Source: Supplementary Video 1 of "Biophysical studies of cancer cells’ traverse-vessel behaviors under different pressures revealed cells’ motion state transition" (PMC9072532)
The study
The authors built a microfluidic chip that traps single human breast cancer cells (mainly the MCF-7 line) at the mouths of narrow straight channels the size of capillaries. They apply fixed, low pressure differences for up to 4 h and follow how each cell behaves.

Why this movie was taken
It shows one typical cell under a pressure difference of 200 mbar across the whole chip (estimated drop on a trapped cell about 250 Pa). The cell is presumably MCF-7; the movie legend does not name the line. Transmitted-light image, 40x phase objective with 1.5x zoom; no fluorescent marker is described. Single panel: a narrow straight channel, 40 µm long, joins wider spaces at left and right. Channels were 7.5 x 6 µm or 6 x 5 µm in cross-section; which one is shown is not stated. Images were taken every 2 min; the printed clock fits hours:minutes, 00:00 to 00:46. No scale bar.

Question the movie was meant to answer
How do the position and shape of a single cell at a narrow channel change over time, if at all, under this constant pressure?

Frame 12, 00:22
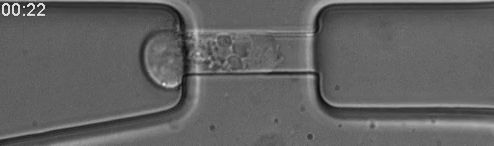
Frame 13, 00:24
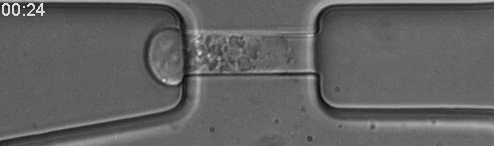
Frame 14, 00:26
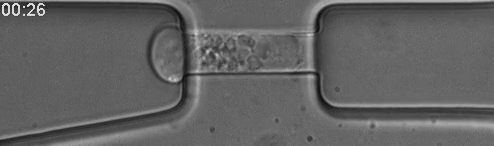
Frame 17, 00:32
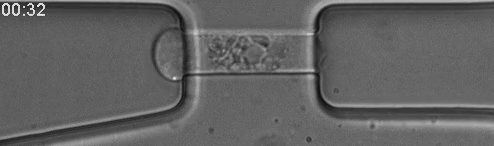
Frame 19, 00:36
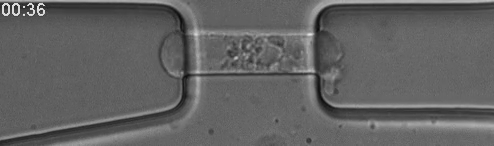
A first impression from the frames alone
Fine granules give way to a few large, clear, sharply bordered compartments during about 20 min of confinement. Seen: at 00:00-00:06 the cell holds small dark beads, with no clear compartment several µm wide. From 00:22-00:24 round clear compartments about 4 µm across stand out. One widens along the channel to about 6 µm by 00:36-00:38. By 00:42-00:44 several compartments of about 6-7 µm, with bright rims, occupy the exit bulge. Known: vacuoles can grow by fusion, macropinocytosis or osmotic water entry. Inference: squeezing may trigger vacuole fusion or swelling on a minute scale, which could buffer volume or membrane. The trend spans many frames, and the compartments stay large and become rounder after leaving the channel, where flattening should relax. That argues against pure compression. Alternatives are older vacuoles hidden in the thick round cell and revealed by thinning, or damage-related vacuolation.

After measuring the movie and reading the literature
One clear compartment widens in a squeezed cell
While one breast cancer cell is pushed through a capillary-sized channel, clear, sharply edged compartments come into view among its granules, and one of the three that could be followed widens from about 4 to 6-7 micrometres in about 10 minutes; whether squeezing causes this is untested.

Cause, identity and true volume cannot be tested on these files: there is no label, depth series, unpressurised detached cell or viability dye. All that follows comes from one cell.

Seen: at the start the trapped cell holds dark beads, mostly 1-2.6 um across, with a few patches up to 3-4 um and no round compartment over 4 um that can be made out by eye. As granular cytoplasm enters the channel, clear compartments with bright rims come into view by about 00:18-00:22. Three were traced. The central one widens from about 11 to 32 um2 between 00:28 and 00:38, with a wide spread at the end. In the exit bulge at 00:42-00:44, four outlines measure 5-7 um. The beads do not give way; they persist to 00:40.

A new test went partly against the growth reading. The two neighbours do not widen: the upper one ends near where it began, and the lower one is steady to 00:30, then its trace becomes erratic and small. Thus 1 of 3 grows, and the summed area of the three is nearly flat. The flat neighbours argue against a focus or scale artefact, but also against general swelling.

Best account: at least one vacuole enlarges, by water entry or by taking up small granules (about 50%). The main rival is that older vacuoles become visible and shift or flatten against each other, with no gain in total volume (about 35%). The large compartments in the exit bulge favour enlargement, but following one across the exit wall is an inference, since tracing fails there. Squeezing as the trigger is untested: the cell was also freshly trypsinised and trapped for about 15 min, and it formed protrusions at both ends. Movie S2, the only other movie, shows no such compartment in the sampled frames, but differs in pressure, granularity and fate.

The paper does not mention vacuoles. Fig 1E appears to print this cell to 28 min with protrusion length only, and Fig 2 holds protrusion curves. Figs 3-6 were read by caption, and the supplementary pictures could not be shown. The nearest known work makes giant vacuoles in detached breast epithelial cells with an actin drug over hours; osmotic swelling of endolysosomes is well known. What would be new is only the setting and the 10-min pace, in one compartment of one cell. I score it as a new case of a known kind, of modest interest.

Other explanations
(1) Older vacuoles revealed by thinning of the cell, or shifting and flattening against each other in depth, with no gain in total volume: about 35%. FOR: they appear as granular cytoplasm enters the slit; patches of 3-4 um exist at the start; the summed area of three is nearly flat. AGAINST: the exit bulge, also outside the slit, shows 5-7 um compartments plainly while the round cell at 00:00-00:06 shows none, though overlap and focus may differ. (2) Damage-related vacuolation: about 10%. FOR: protrusions at entrance 00:12-00:20 and at exit. AGAINST: sharp outline and orderly transit to 00:44; viability untested. (3) Surface blebs or gaps between vacuoles: about 5%. FOR: the central interior is as grey as cytoplasm (96-103 against background near 98). AGAINST: closed bright rim in channel and bulge. (4) Drift, focus or display artefact: under 3%; mean grey 97.9-99.0 throughout.

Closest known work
Nearest, PMC11542918 (passages opened): detached MCF-10A cells with actin disrupted by latrunculin B form vacuoles by a macropinocytosis-like process and fuse them into one giant vacuole. Same: detached breast epithelial cell, enlarging vacuoles; it cites large vacuoles in some breast circulating tumour cells. Differs: drug-induced, from about 2 h to 24 h, no squeezing; vehicle-treated suspended cells had none at 6 h. Left as new: only the setting (low-pressure slit transit) and the 10-min scale, in one compartment of one cell. PMC5342458 (passages opened): review of osmotic vacuolation, including oncosis after mechanical injury. PMC11208511 (passages opened): breast cells lose cytoplasmic and nuclear area after constrictions; search for vacuol returned no passage. PMC12402161, PMC12376581 (searched inside): no match for vacuol. PMC7782506 (searched inside): only a nuclear-repair passage. PMC12185762 (abstract only): crowding triggers macropinocytosis in epithelium. PMC7012607 (abstract only): notochord vacuoles bear compression.

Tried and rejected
General swelling of all large compartments: came out against, 2 of 3 do not widen. Automatic ring finder: not discriminating, also fires in Movie S2; first version gave no output. Bead-size measure: fails its positive case at 00:38. Traces at 00:22-00:24, 00:40, in early frames, and of the lower neighbour after 00:30: seed-dependent or slipping. Loss of a large neighbour by fusion: not seen, side compartments remain visible to 00:36-00:38, though a transfer of volume is not excluded.

